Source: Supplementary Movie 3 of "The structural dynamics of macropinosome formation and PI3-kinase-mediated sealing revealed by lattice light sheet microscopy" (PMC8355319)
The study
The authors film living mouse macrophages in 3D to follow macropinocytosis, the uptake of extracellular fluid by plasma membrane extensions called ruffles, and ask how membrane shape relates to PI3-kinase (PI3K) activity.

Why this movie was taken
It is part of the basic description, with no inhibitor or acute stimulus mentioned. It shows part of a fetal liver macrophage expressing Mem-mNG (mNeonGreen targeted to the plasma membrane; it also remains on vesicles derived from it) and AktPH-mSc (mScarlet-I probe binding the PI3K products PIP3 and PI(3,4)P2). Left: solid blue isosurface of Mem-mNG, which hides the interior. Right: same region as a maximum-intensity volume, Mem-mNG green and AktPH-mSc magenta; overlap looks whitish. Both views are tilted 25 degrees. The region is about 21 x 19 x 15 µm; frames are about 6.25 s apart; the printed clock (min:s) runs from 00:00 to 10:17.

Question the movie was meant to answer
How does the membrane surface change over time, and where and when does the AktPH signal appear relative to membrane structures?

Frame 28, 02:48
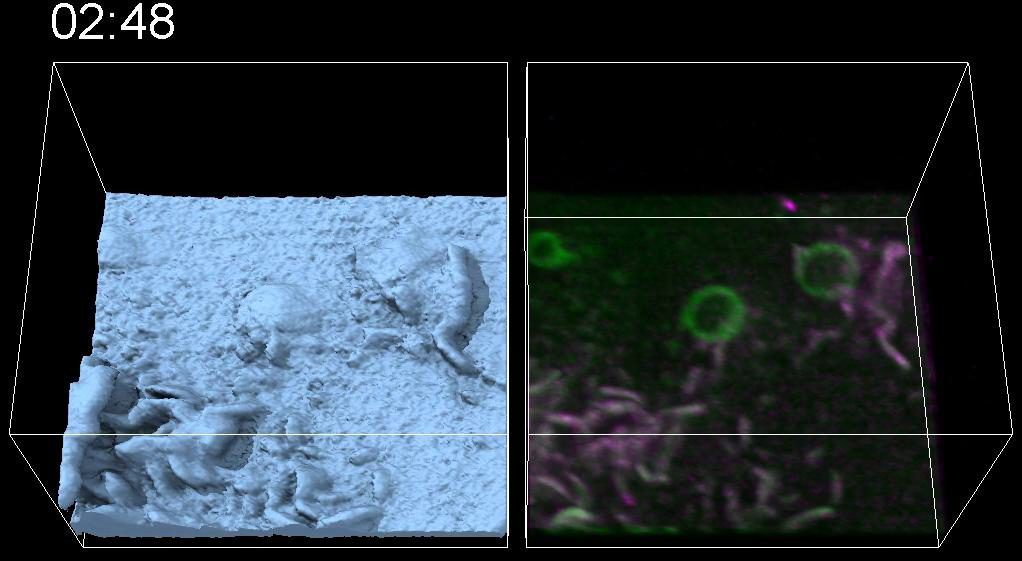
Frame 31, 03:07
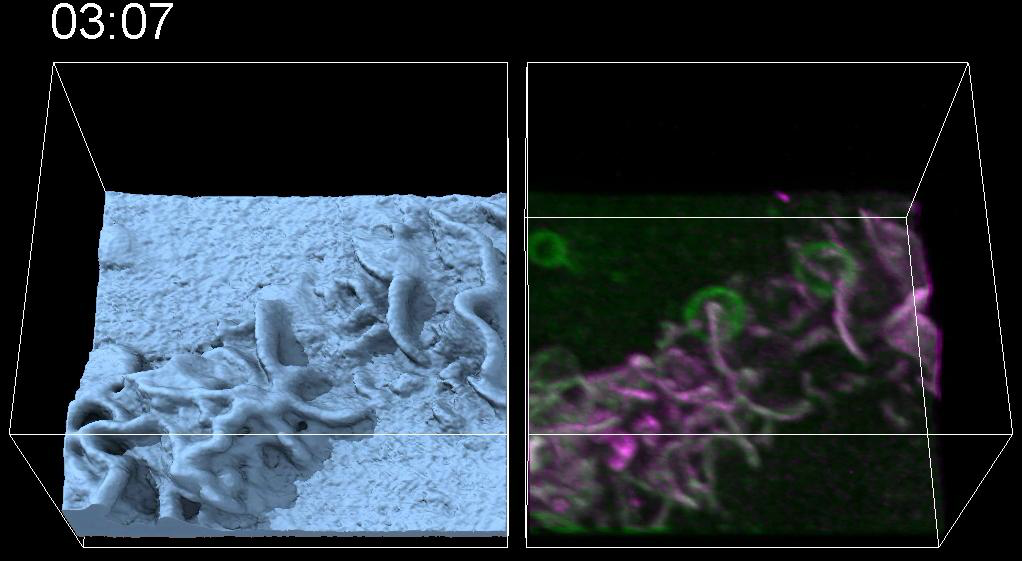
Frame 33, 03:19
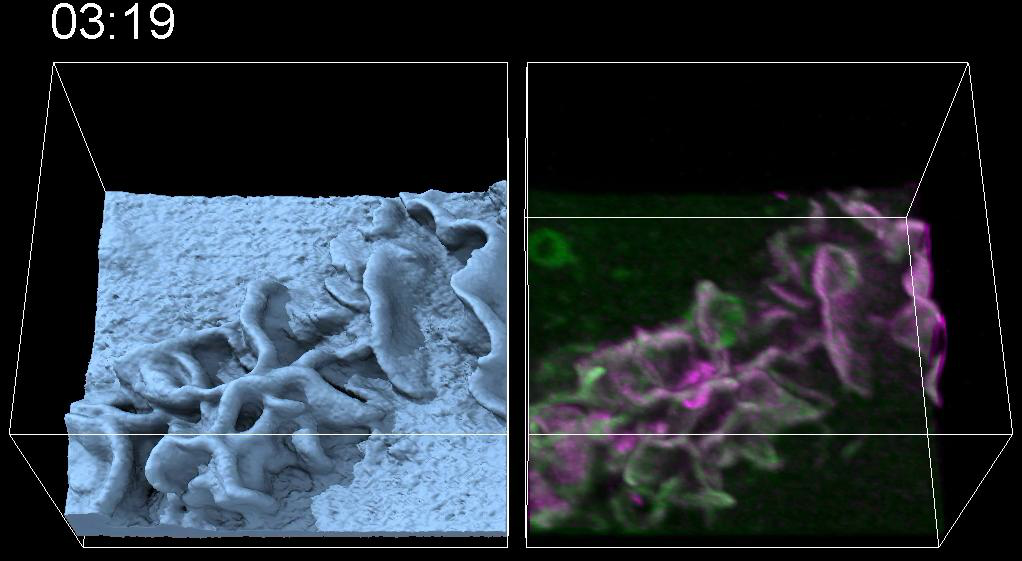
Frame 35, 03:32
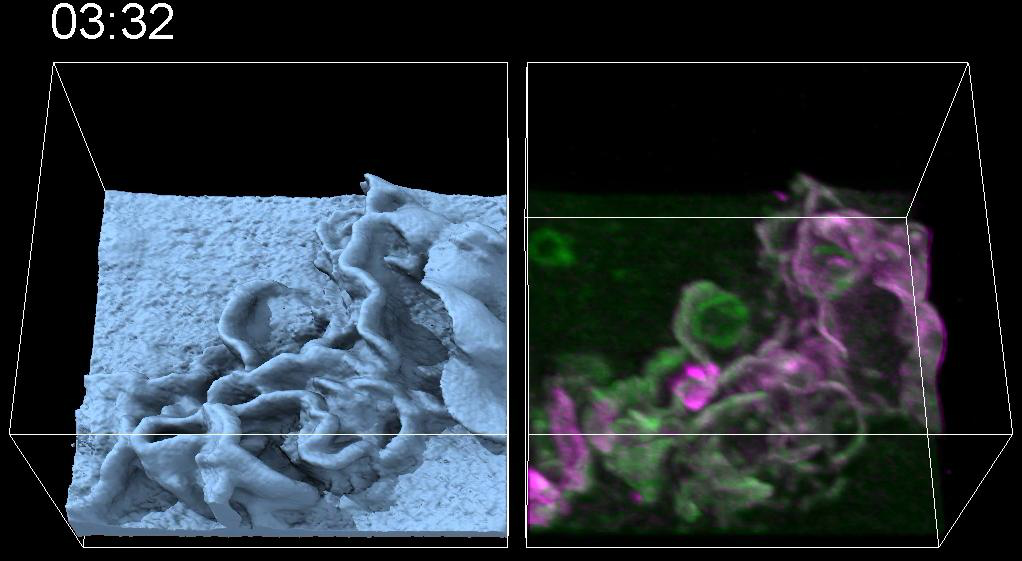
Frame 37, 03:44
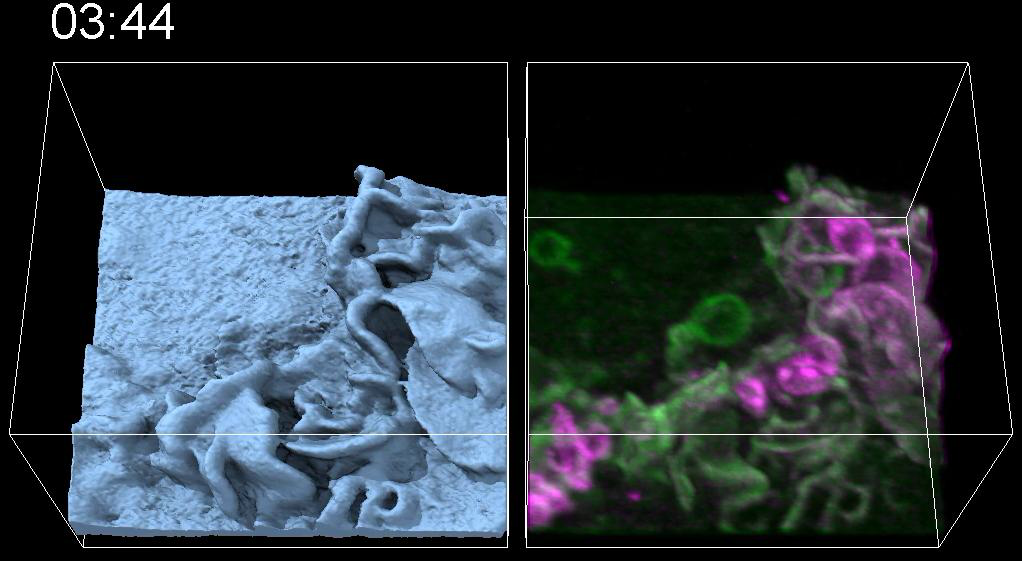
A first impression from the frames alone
The large, obvious cups mostly fail, while small hidden pockets at ruffle bases become the macropinosomes. Frames show the broad circular ruffle crumpling without a clear vesicle, the flap folding away, and the big canopy collapsing. Surviving rings instead appear low in the tangle, first as compact AktPH bodies and then as vesicles under smooth domes. The first-burst overhanging sheet (frames 7-15) also seems to add little fluid. This differs from the familiar picture of one large circular cup closing at its rim. Inference: productive closure may happen where several sheets meet at the base, and tall sheets may mainly supply membrane or walls.

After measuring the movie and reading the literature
Base pockets often succeed; big folds sometimes do
In one filmed region of a macrophage, four of five large open membrane folds vanished without making a vesicle of their own while some small bright pockets low in the folds became vesicles, which the paper largely reports, and in a companion movie a large fold did close into the largest vesicle seen.

Macrophages drink by raising sheets of membrane that must seal into vesicles. No dye or raw volume is available here, so sealing itself is untested; what follows is hand-traced from rendered movies.

The first reader's contrast holds in part. In Movie 3, four of five large open structures leave no vesicle of their own: the circular ruffle is loose curls by frame 38-39, the flap is gone by frame 44, the canopy by frame 76, and the first-burst sheet crumples onto an older vesicle. The fifth, the AktPH-poor back loop, folds down where a surviving ring appears, which counts against the idea. The small bright bodies are less uniformly successful than claimed: of eight followed, two clearly become rings, one probably does, three end against a neighbour, and two fade without a ring.

The bodies carry more AktPH relative to membrane than the large folds beside them: 1.9-2.6 against about 1.0 and 0.6 in the second burst, 1.3-1.8 against 0.7-1.0 in the third. Side views place most bodies low, though bright AktPH also sits high in tall sheets at frames 31-32 and 39. In the one case measured, the ring left under the crumpled sheet holds about the volume of the older rings that merged there (86-102%), so that sheet added little fluid. This assumes spheres.

A second field limits the rule. Movie 5 frame 1 matches Movie 8 frame 26, making them one recording. Small rings form at the foot of a ruffle; a front lobe folds over them and flattens, while a connected rear sheet extends, rolls over and closes into by far the largest vesicle. Figure 3 presents that closure. Across both fields five large folds leave no vesicle of their own, one is ambiguous and one closes: too few for a general statement.

The source paper already says that smaller extensions fuse near the base of larger ruffles, that about 88% of macropinosomes arise by collision, and that AktPH-losing ruffles recede. Figures 2, 4 and 5 and Supplementary Figure 1 show this. Dictyostelium cups are known to pinch vesicles off their base, to close later at the lip, and to fail. What remains is the fate of a few named folds.

The observation is partly confirmed and the interpretation partly supported. Why some folds close and others do not, and whether sheets mainly supply membrane, is inference.

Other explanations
1. Base rings descend from the mouths of large folds: about 20% for most rings. For: back loop; bright bodies at f36-37 touch the circular ruffle's rear wall. Against: in f68-72 and Movie 8 the bodies exist while the large folds are still open.
2. Detection bias contributes: about 40%. For: the authors find closures by the AktPH spike; opaque isosurface and MIP hide AktPH-poor closures; the Movie 5 vesicle dims in magenta (99th percentile of the panel 139 at f36, 64 at f66, 116 at f74). Against: no green ring replaces the canopy, and none is seen at the centre of the circular ruffle.
3. Collapsed sheets trapped fluid that merged at once into older vesicles: about 15%. For: sac-like outline at f13, final ring larger than any precursor. Against: older rings already supply 86-102% of its volume.
4. Bright bodies are not all sealed vesicles: about 30% for some. For: 2 of 8 fade without a ring. Against: ring shape in most.
5. Splice or drift artefact: under 5%.

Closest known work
PMC8355319 (source, opened) is nearest: base pockets, collisions and AktPH-losing ruffles that recede are all stated. Left over: only the fates and counts of a few named large folds.
PMC7614961 (Dictyostelium, opened, passages): cups close at lip or base, basal closure can precede lip closure, and cups can fail. Same: vesicles pinched near the base while the upper structure persists. Differs: a single cup, and linear ruffles or flaps are not used there.
PMC8203412 (abstract only): in RAW264 cells after Rac1 photoactivation many premacropinosomes do not become typical macropinosomes, so failure is known.
PMC6219714 (identifier recalled as the tent-pole paper): not in the open collection, not a test.

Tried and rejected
My earlier statement that one and the same sheet first shelters base rings and then closes is withdrawn: the frame series shows the front lobe over the base rings flattening (Movie 8 f22 to Movie 5 f5) while a connected rear sheet extends and closes. First circle fitter locked onto inner rims; replaced. Third-burst fits at f75-77 (off-centre) and the f9 base-body fit (whole cluster) are not used. Lower-ring fits sit slightly inside the rim. Hot-pixel heights at f38-39 mix base bodies with a tall bright ruffle. Magenta threshold in Movie 5 picked other objects at f36, so only panel percentiles and images are used. A full 3D concavity tally cannot be made from renderings. Frames 35-36 are too crowded to exclude partial sealing of the circular ruffle.

